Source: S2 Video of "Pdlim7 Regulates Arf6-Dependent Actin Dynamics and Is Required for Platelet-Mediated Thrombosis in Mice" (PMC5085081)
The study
The authors study Pdlim7, an actin-associated PDZ-LIM protein, in blood platelets, comparing wild-type mice with mice lacking Pdlim7 throughout the body.

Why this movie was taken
To follow actin in living platelets as they settle and spread on a glass-bottomed dish, complementing images of fixed cells. Washed platelets come from Lifeact-GFP reporter mice; green marks filamentous actin. Left, labelled +/+: wild type. Right, labelled -/-: Pdlim7 knockout. The two sides are separate recordings (samples of 5/12/16 and 5/24/16) shown side by side. Imaging is TIRF-SIM (super-resolution, near the glass) with a 100X objective. Methods give one image every 12 s, but the file seems to hold more distinct images than that implies, so the interval is unsure. The printed clock runs from 0.5 s to about 7 min 12 s. The scale bar is unlabelled; it is 5 µm in the related figure. The paper notes photobleaching after 3 to 4 min of illumination.

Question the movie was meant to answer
How do filamentous actin and platelet outline change over time on glass, and do the two genotypes differ?

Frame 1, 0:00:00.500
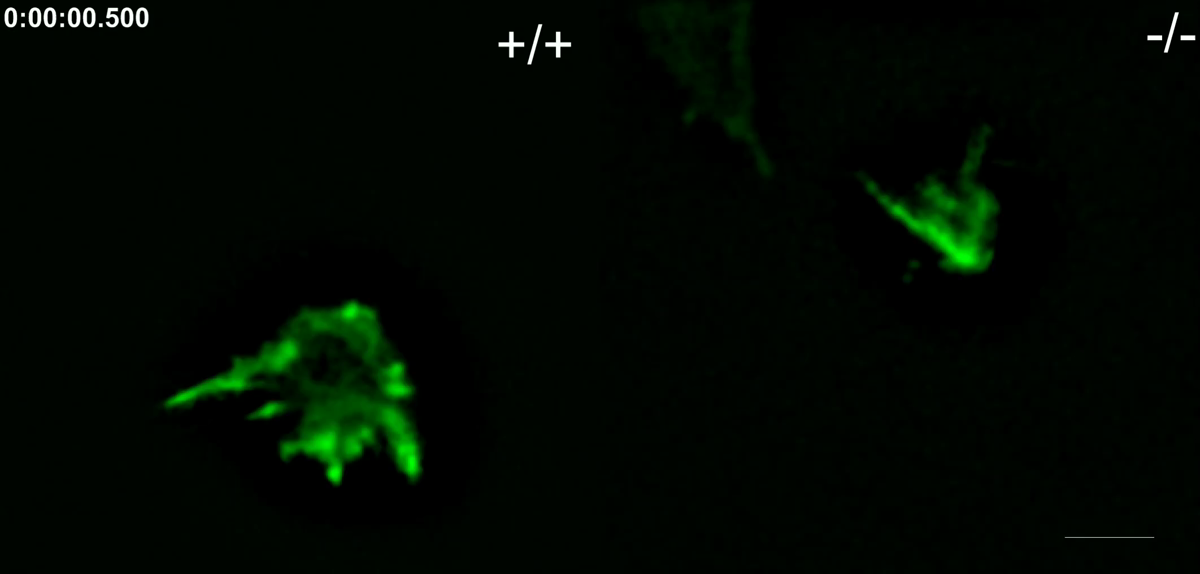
Platelets are small, anucleate cells that circulate as discs and, on meeting a surface, rebuild their actin cytoskeleton. In other work, integrin and agonist signals drive severing and new assembly of filaments: bundles push out filopodia, Arp2/3 networks fill lamellipodia between them, and myosin tension and adhesions organise nodules or stress fibres; blocking Arp2/3 stops mouse platelets from spreading (PMC4458878). Pdlim7 lies along F-actin in resting and spreading mouse platelets, and its PDZ-LIM family binds partners such as α-actinin, β-tropomyosin and β1-integrin (PMC3835322), so its loss could alter how filaments are built, anchored or turned over. Lifeact-GFP reports filamentous actin, here only in the thin layer near the glass.

Both platelets are already activated and attached as recording begins, so first contact has been missed. The wild-type cell is partly spread: F-actin concentrates in a long, tapering filopodium, in short stubby projections and in bright foci along its margin, probably where filaments are bundled or adhesions form, while the centre is sparse. The knockout cell covers roughly 40% of the wild-type area, with two thin spikes and actin concentrated along one side and at the corner opposite the spikes. A dimmer neighbour, cut off by the field edge, also bears a spike.

The knockout may spread less, or may simply have landed later; one cell per genotype cannot separate these.

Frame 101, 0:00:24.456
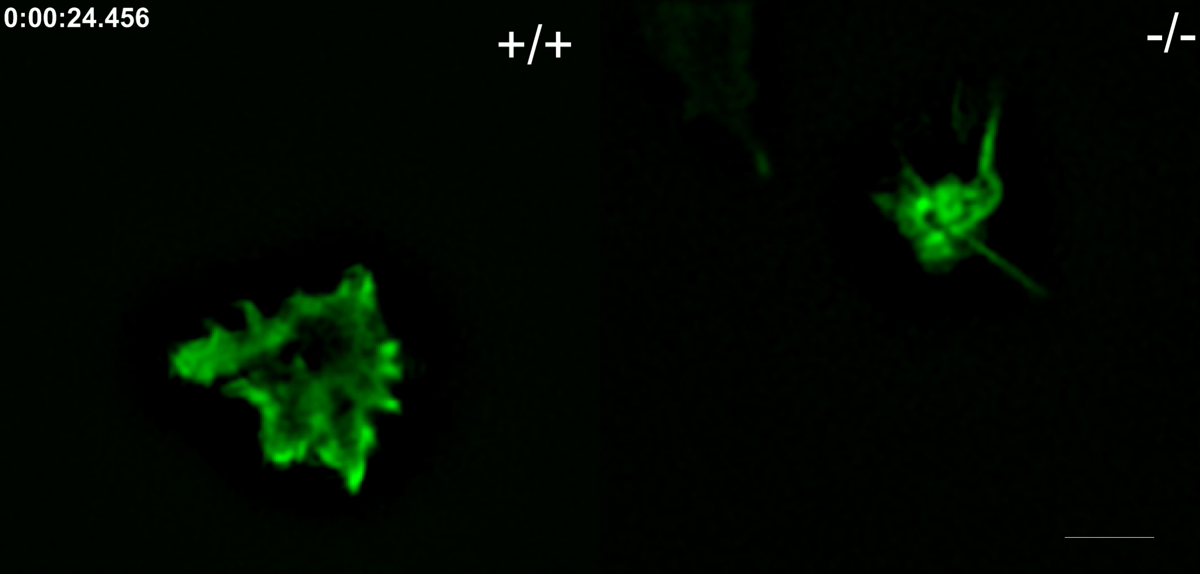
The wild-type platelet is turning from bundled spikes to broader sheets, as expected if branched, probably Arp2/3-driven assembly now fills in around filopodial bundles. Its long filopodium thickens within 12 s, then becomes a blunt, actin-rich lobe bearing side spikes, without reaching further out. Along the lower margin, the early projections give way to a continuous edge and then a new pointed tip. Foci on the side opposite the lobe stay nearly in place, so they may be adhesion-anchored, while the centre remains poor in F-actin.

The knockout is equally dynamic but stays spiky and compact. One original spike shortens and the other lengthens; by 24 s a thin new one extends from the opposite side. Its one-sided actin band gives way to loops in the body, possibly nodules or folded membrane. So losing Pdlim7 does not prevent filopodium formation or rapid remodelling here, though spikes could also swing in or out of the TIRF layer.

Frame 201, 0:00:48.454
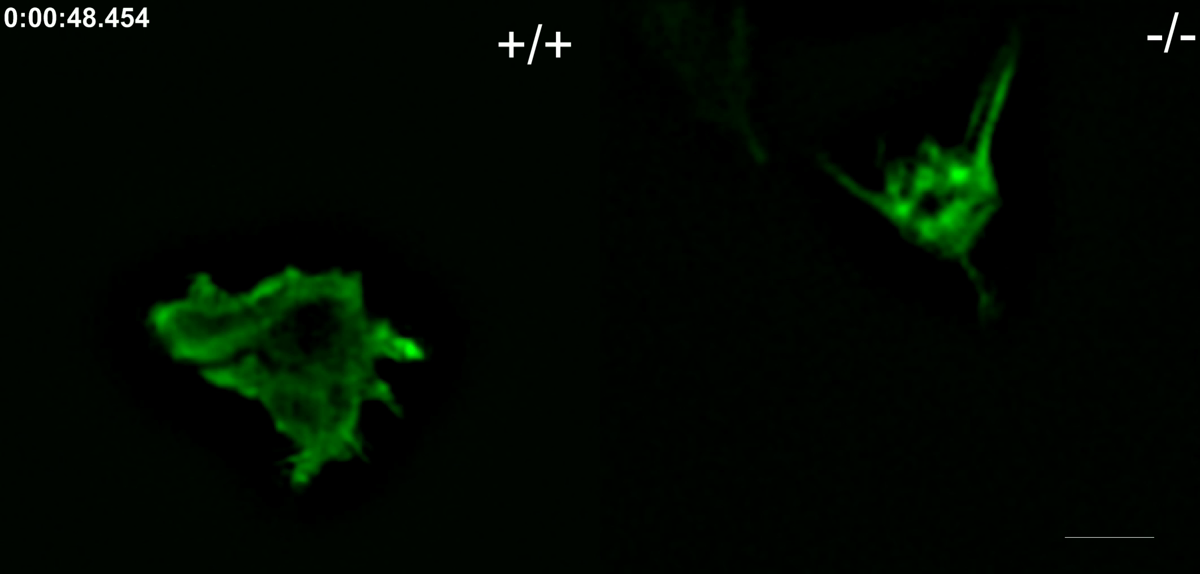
The wild-type platelet is redistributing its margin rather than simply growing. Its lobe, brightly lined along both sides at 36 s, pushes slightly further out and by 48 s is a smooth sheet with an F-actin rim around a sparser interior, as expected of a lamella assembling at its edge. The lower margin rounds into a sheet, then narrows to a tip with fine spikes, probably because weakly attached edge is pulled back. The foci opposite the lobe hold until 36 s, then give way to a longer projection with an actin-rich tip and a thin spike, so they were not just fixed anchors as I suggested; faint streaks beyond them suggest filopodia settling into the TIRF layer.

The knockout still makes filopodia without sheets between them. Its upper spike lengthens as a double strand and another extends on the left, while the lower one breaks into fragments and a shorter one appears at a new angle, perhaps by swinging. The body now looks drawn taut between spikes, its F-actin forming a mesh around dark gaps, with possible nodules.

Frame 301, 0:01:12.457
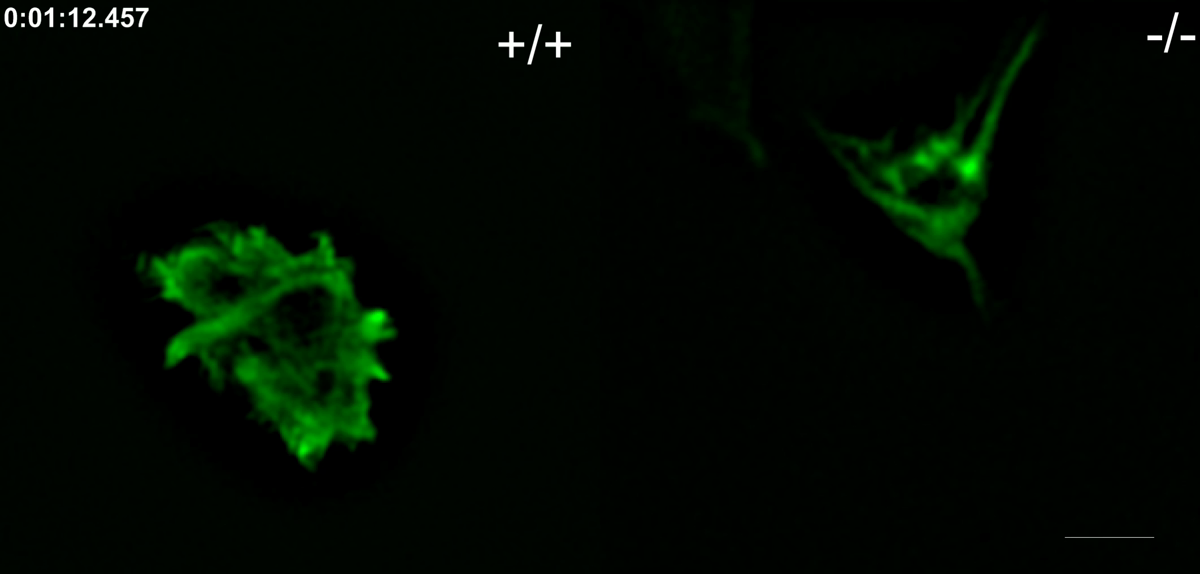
The wild-type platelet now builds sheets on both sides of a persistent actin cable. By 60 s its lobe fans sideways and the lower tip fills out into a rounded lamella, both with ruffled, F-actin-rich edges, probably from branched assembly. By 72 s these edges are ragged and spiky, and a curved F-actin band sits inside the lobe's margin, suggesting inward flow or partial edge collapse. The cable along one side of the lobe stays and arches past the F-actin-poor centre, so that side of the "rim" I described was probably a bundle, perhaps contractile. The projection opposite curls, then shortens to a bright stub, probably pulled back.

The knockout keeps its long upper spike and the bright focus at its base. Several curved spikes at its left become straighter strands, and the edge from there to the lower corner looks taut. The lower spike vanishes at 60 s and is back by 72 s, consistent with swinging out of the TIRF layer, though rapid regrowth is possible. No broad lamella forms.

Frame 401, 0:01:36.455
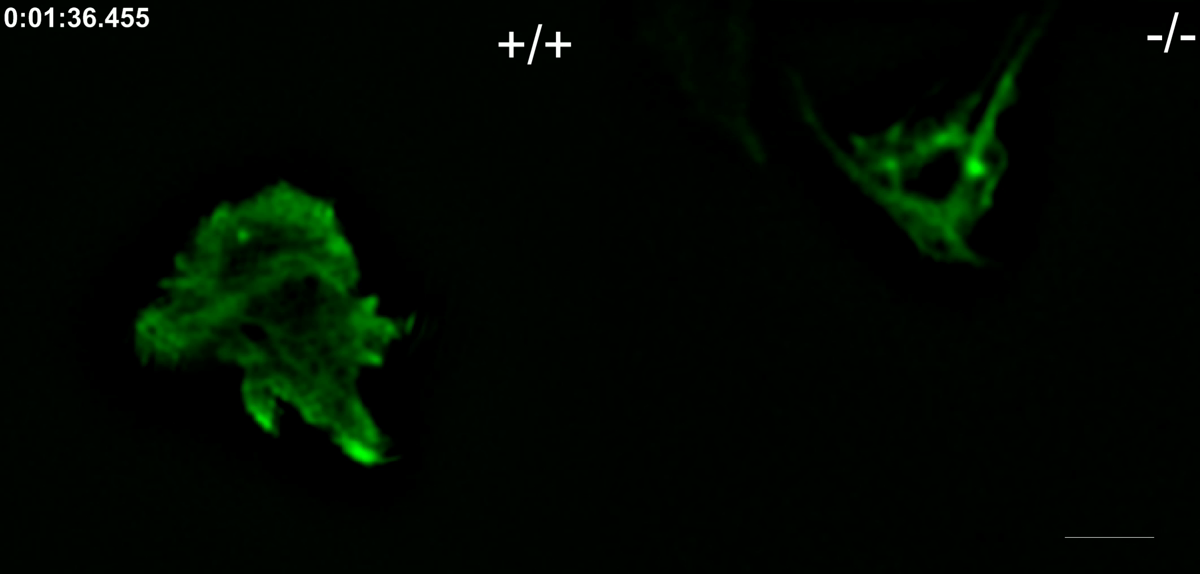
The wild-type platelet is moving its protrusive activity around its margin. Its lobe advances as a broad fan with a dense F-actin edge, smoother by 96 s, as expected of branched assembly. The cable behind it, which I called persistent, loosens into a diffuse band, perhaps as filaments unbundle or tension drops, and its outer end splits into two bright tips at 84 s, then flattens into a sheet. The stub opposite extends an actin-rich spike by 84 s, then largely loses it by 96 s, leaving faint streaks outside, possibly retraction or lift-off. The lower lamella sprouts fine spikes, then narrows into two bright-tipped prongs, probably because poorly anchored edge between them withdraws.

The knockout redistributes actin without a comparable fan. Its lower spike shortens to a stub, the left one lengthens and swings upward, and the body's mesh opens into a ring around an F-actin-poor gap. The focus at the upper spike's base persists, while a small curved bulge beside it may be an incipient ruffle.

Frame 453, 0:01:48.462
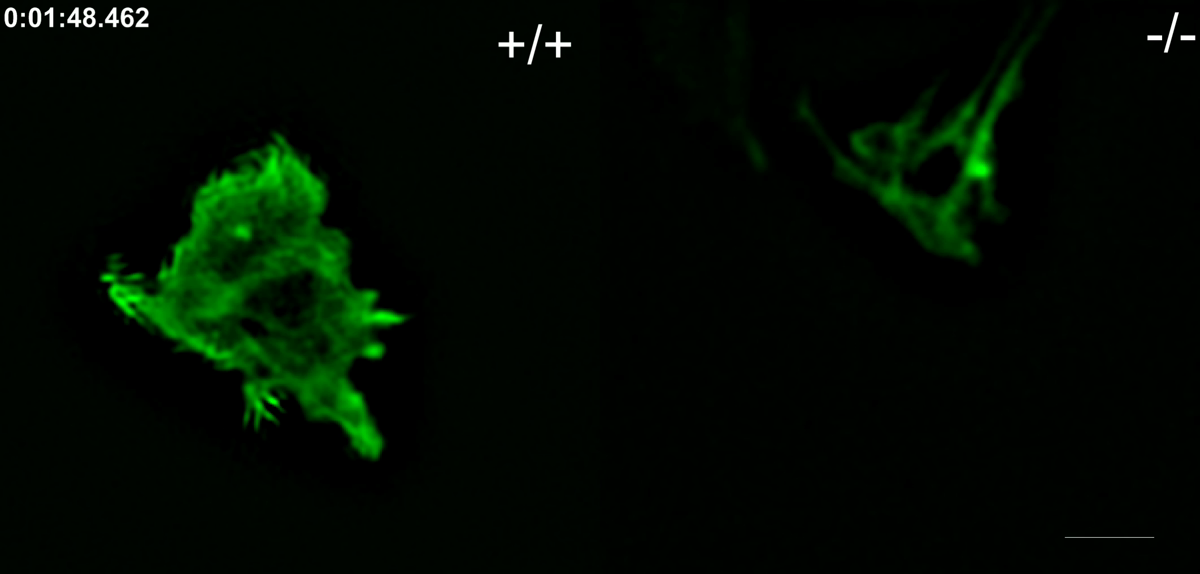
The wild-type platelet makes one of its largest gains so far, adding roughly a fifth to its footprint in 12 s while bundling filaments along edges that had been smooth sheets; some of that gain may reflect the brighter image. Its lobe narrows and pushes outward, and its edge breaks into a dense fringe of fine spikes, probably because filaments of the branched network are being gathered into parallel bundles, or because sheet between existing bundles withdraws. The blunt sheet beside the lobe becomes a tapered, multi-stranded projection, and the margin below it fills in and straightens. One lower prong splays into several fine filopodia; the other loses its intensely bright tip. Opposite, a spike extends again from the stub. A focus inside the lobe and the F-actin-poor centre both persist, so the strongest remodelling is peripheral.

The knockout keeps its ring and the focus at the base of its upper spike, now clearly double-stranded. Its left spike shortens, a new one rises beside a small actin loop, and the bulge I called an incipient ruffle gives way to a thin downward projection. It still shows no broad lamella.

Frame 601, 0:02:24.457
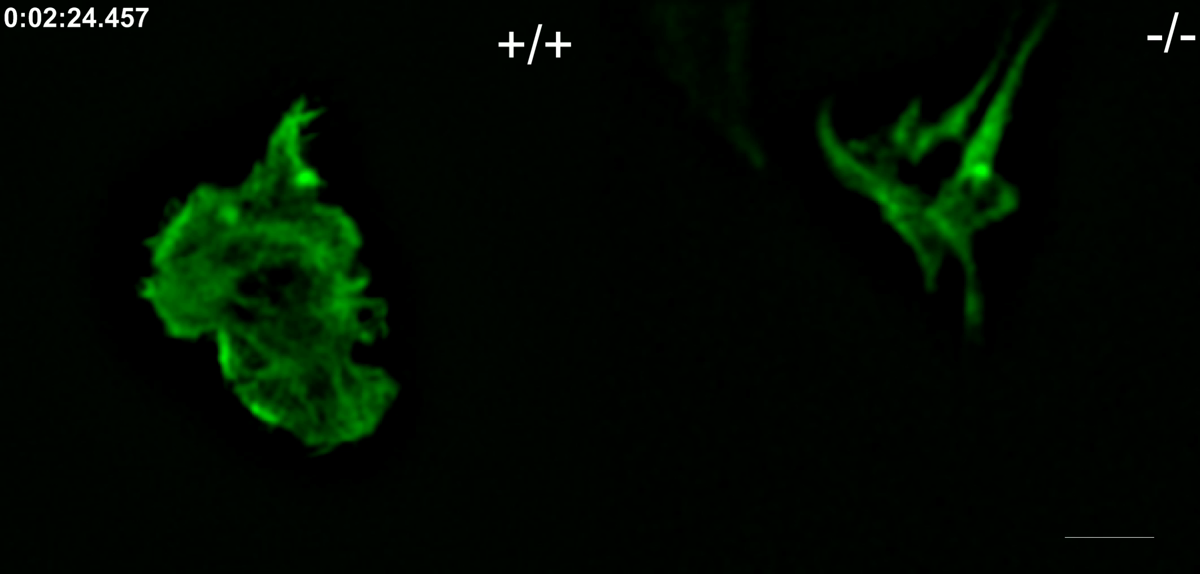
The wild-type platelet cycles between sheet and spike, as if branched assembly and bundling or edge withdrawal take turns. By 120 s its tapered side projection has become a rounded lamella and its splayed filopodia a small ruffle. At 132 s the margin is spiky again, and by 144 s it has smoothed. This resembles the swings since 60 s, but one image per 12 s cannot fix a period. Below, a single spike and a flaring prong give way to one broad lamella with an actin-rich edge, probably as sheet fills between them. The upper lobe meanwhile loses its flanks but not its reach: it narrows to a frayed projection with a bright focus at its base while its tip pushes further out. Curved bundles arching past the F-actin-poor centre, clearest at 132 s, may carry myosin tension.

The knockout extends a thin lower filopodium by 132 s, joined by a shorter spike. Its ring opens by 144 s as the upper spike's strands separate, perhaps under tension, while the basal focus persists beside a small actin loop. It still forms no broad lamella.

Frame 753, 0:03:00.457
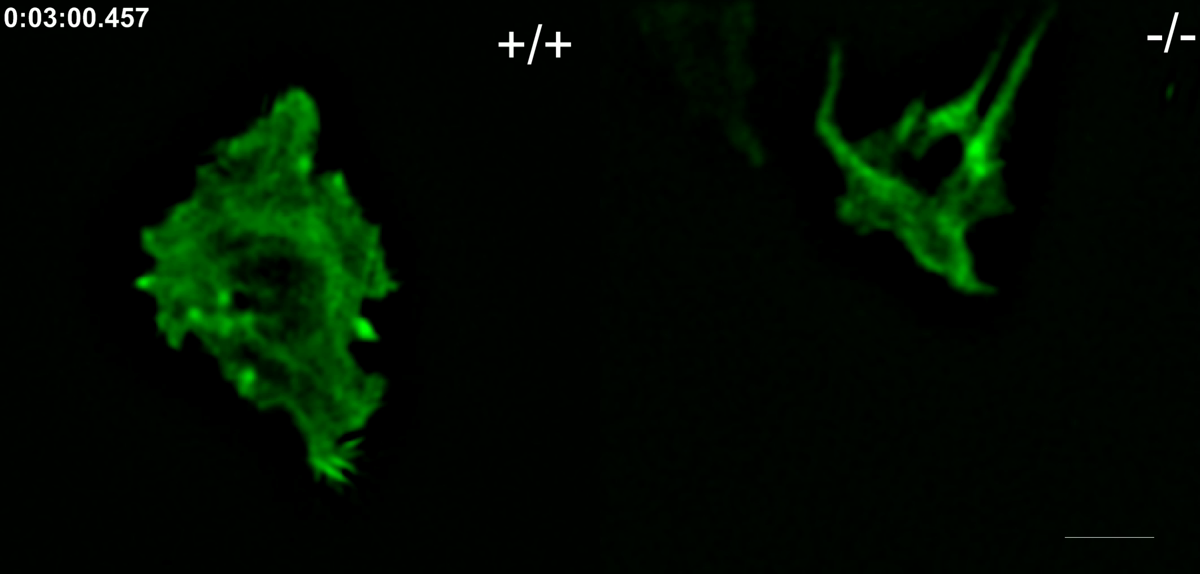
The wild-type platelet is evening out into a single spread body, with F-actin organised around its sparse centre. By 156 s the cleft between its side and lower lamellae has filled in, while the broad lower lamella loses its flanks and narrows to a tip that pushes further out, carrying one spike and then, at 180 s, a splayed tuft of filopodia. The opposite flank bulges as a sheet at 168 s and turns jagged by 180 s, so sheet and spike still alternate. The frayed upper projection widens again into a blunt lobe. Bright foci now lie inside the margin beside the centre, some next to small dark gaps, possibly nodules or adhesions left behind as the edge moves.

The knockout makes its first small sheets: its lower filopodia give way to a fringed tip, then a rounded, F-actin-rimmed lobe at 168 s that sharpens by 180 s, and its left flank starts to widen. A sideways spike lengthens and then disappears, leaving a ragged web. Its left and upper spikes persist, so losing Pdlim7 does not abolish sheet formation here, though the sheets remain small.

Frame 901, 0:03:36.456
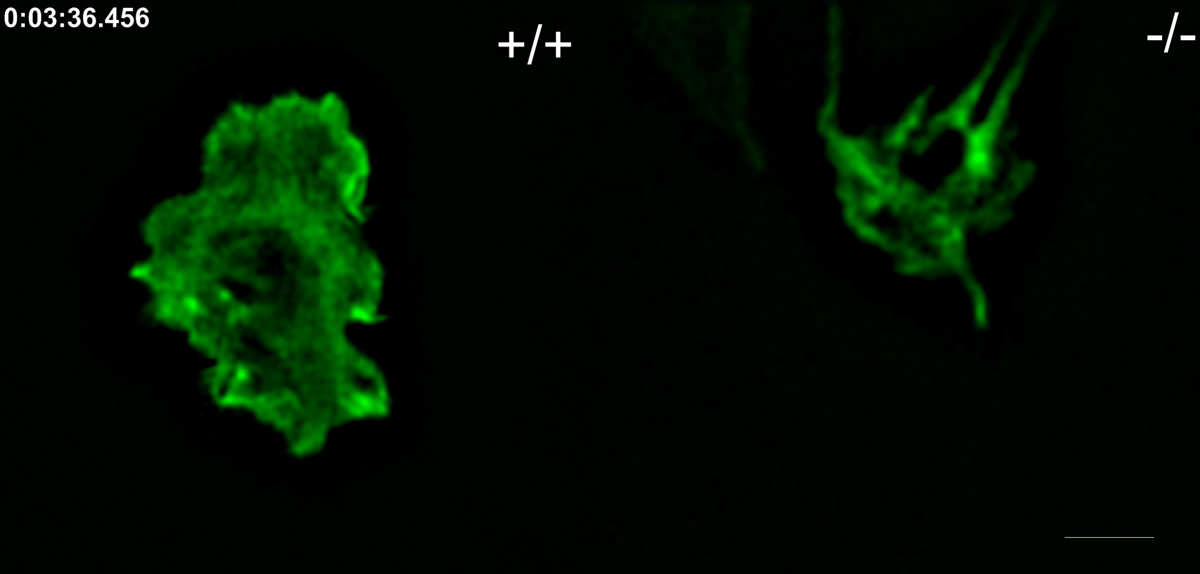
The wild-type platelet is consolidating its spread, adding lamella outside an F-actin arch that keeps bordering its sparse centre. The upper lobe widens into a spiky fan by 192 s, then a blunt sheet with lengthwise bundles at 204 s, and a broader ruffled lobe at 216 s. This fits branched assembly filling in around bundles. The lower tuft withdraws to a blunt stub by 192 s, while new actin-rich edges enclosing small dark gaps form on either side of it by 216 s, probably folded or ruffling membrane. Two foci beside the centre keep their places and contrast throughout, which suggests anchorage. They already approach or exceed the usual lifetime of actin nodules, about 22 s in spreading mouse platelets (PMC4458878), so longer-lived adhesions or bundle ends are as likely.

The knockout still favours filopodia: its lower point becomes a long, thin spike, and its left spike straightens and lengthens. A small sheet fills the left flank at 192 s and is not lost: by 216 s the same area is still covered, its F-actin rearranged into a mesh with gaps behind a brighter rim. The focus and actin ring below the upper spikes persist, so its core framework is more stable than its edge.

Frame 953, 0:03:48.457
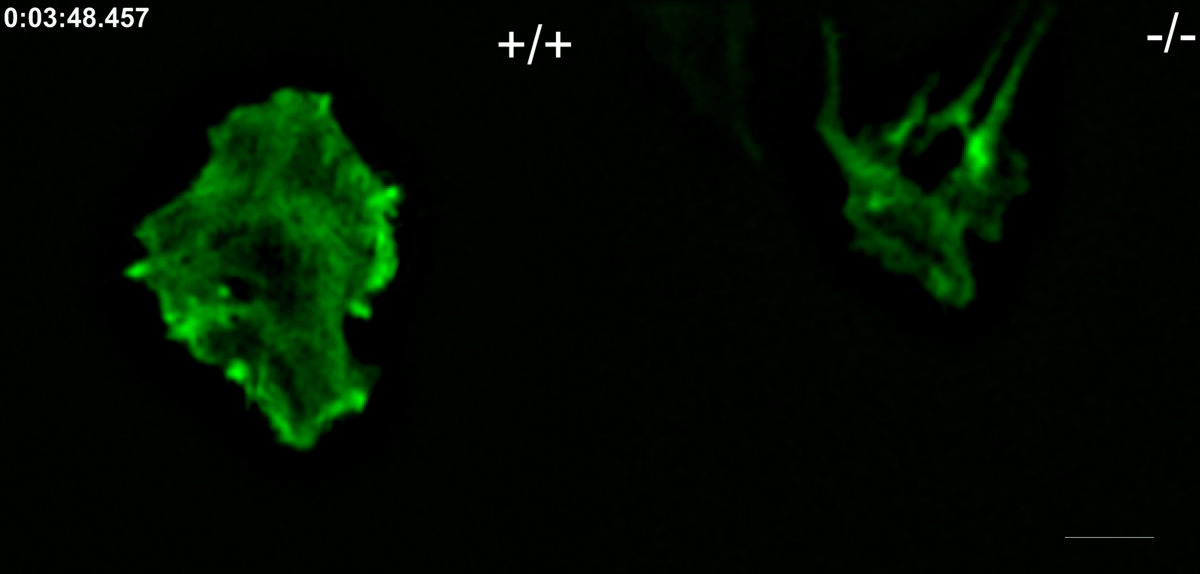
The wild-type platelet is turning a lobed outline into a more continuous, polygonal one, as clefts between protrusions fill in. The notches on both sides of the upper lobe give way to nearly straight edges, probably because lamella fills them while tension pulls the margin taut between attached corners. The flank beside the centre pushes outward, carrying a thick F-actin band with stubby spikes, likely a ruffle or dense new assembly. The lower folds lose their dark gaps and condense into a bright focus and a marginal bar, consistent with folding or withdrawal. Fine streaks across the body suggest filaments aligning into bundles. Of the two foci beside the centre, the inner one persists while the outer one dims.

The knockout's long lower spike becomes a short, blunt, F-actin-rich tip, probably by retraction, while sheet fills its base and its coverage toward that end grows by about a third. Its left flank stays covered. The ring and basal focus again outlast the edge. The cell dims, but its neighbour dims with it and an earlier shared dip at 192 s reversed, so a focus or exposure change fits better than F-actin loss or steady bleaching.

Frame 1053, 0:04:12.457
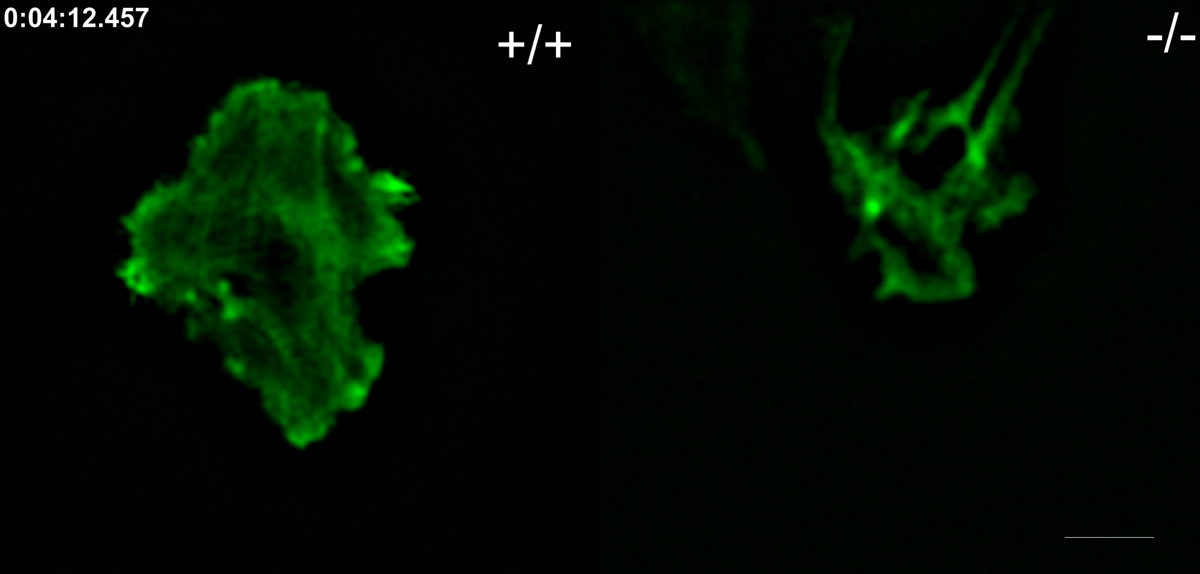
The wild-type platelet returns to a lobed, cross-like outline, so the polygonal smoothing I described was only temporary. Its thick flank band surges outward by 240 s as a dense, square-fronted sheet, with an F-actin-poor zone between it and the arch beside the centre, consistent with fresh, probably Arp2/3-driven assembly at the front. By 252 s that sheet has split into a spiky tuft and a blunt lobe, as bundling or edge withdrawal takes over. The opposite flank replaces its single spike with a scalloped lamella, while the actin-rich margin just below withdraws toward the foci beside the centre. Both foci there hold their places, and the outer one recovers its contrast, perhaps as adhesions; the arch persists, possibly under tension.

The knockout broadens its blunt tip into a concave, F-actin-rimmed edge around a gap, as if strung between two attached corners rather than filled by sheet. A new focus brightens in its left body while the long-lived basal focus weakens, so its framework is also being remodelled, though the ring remains.

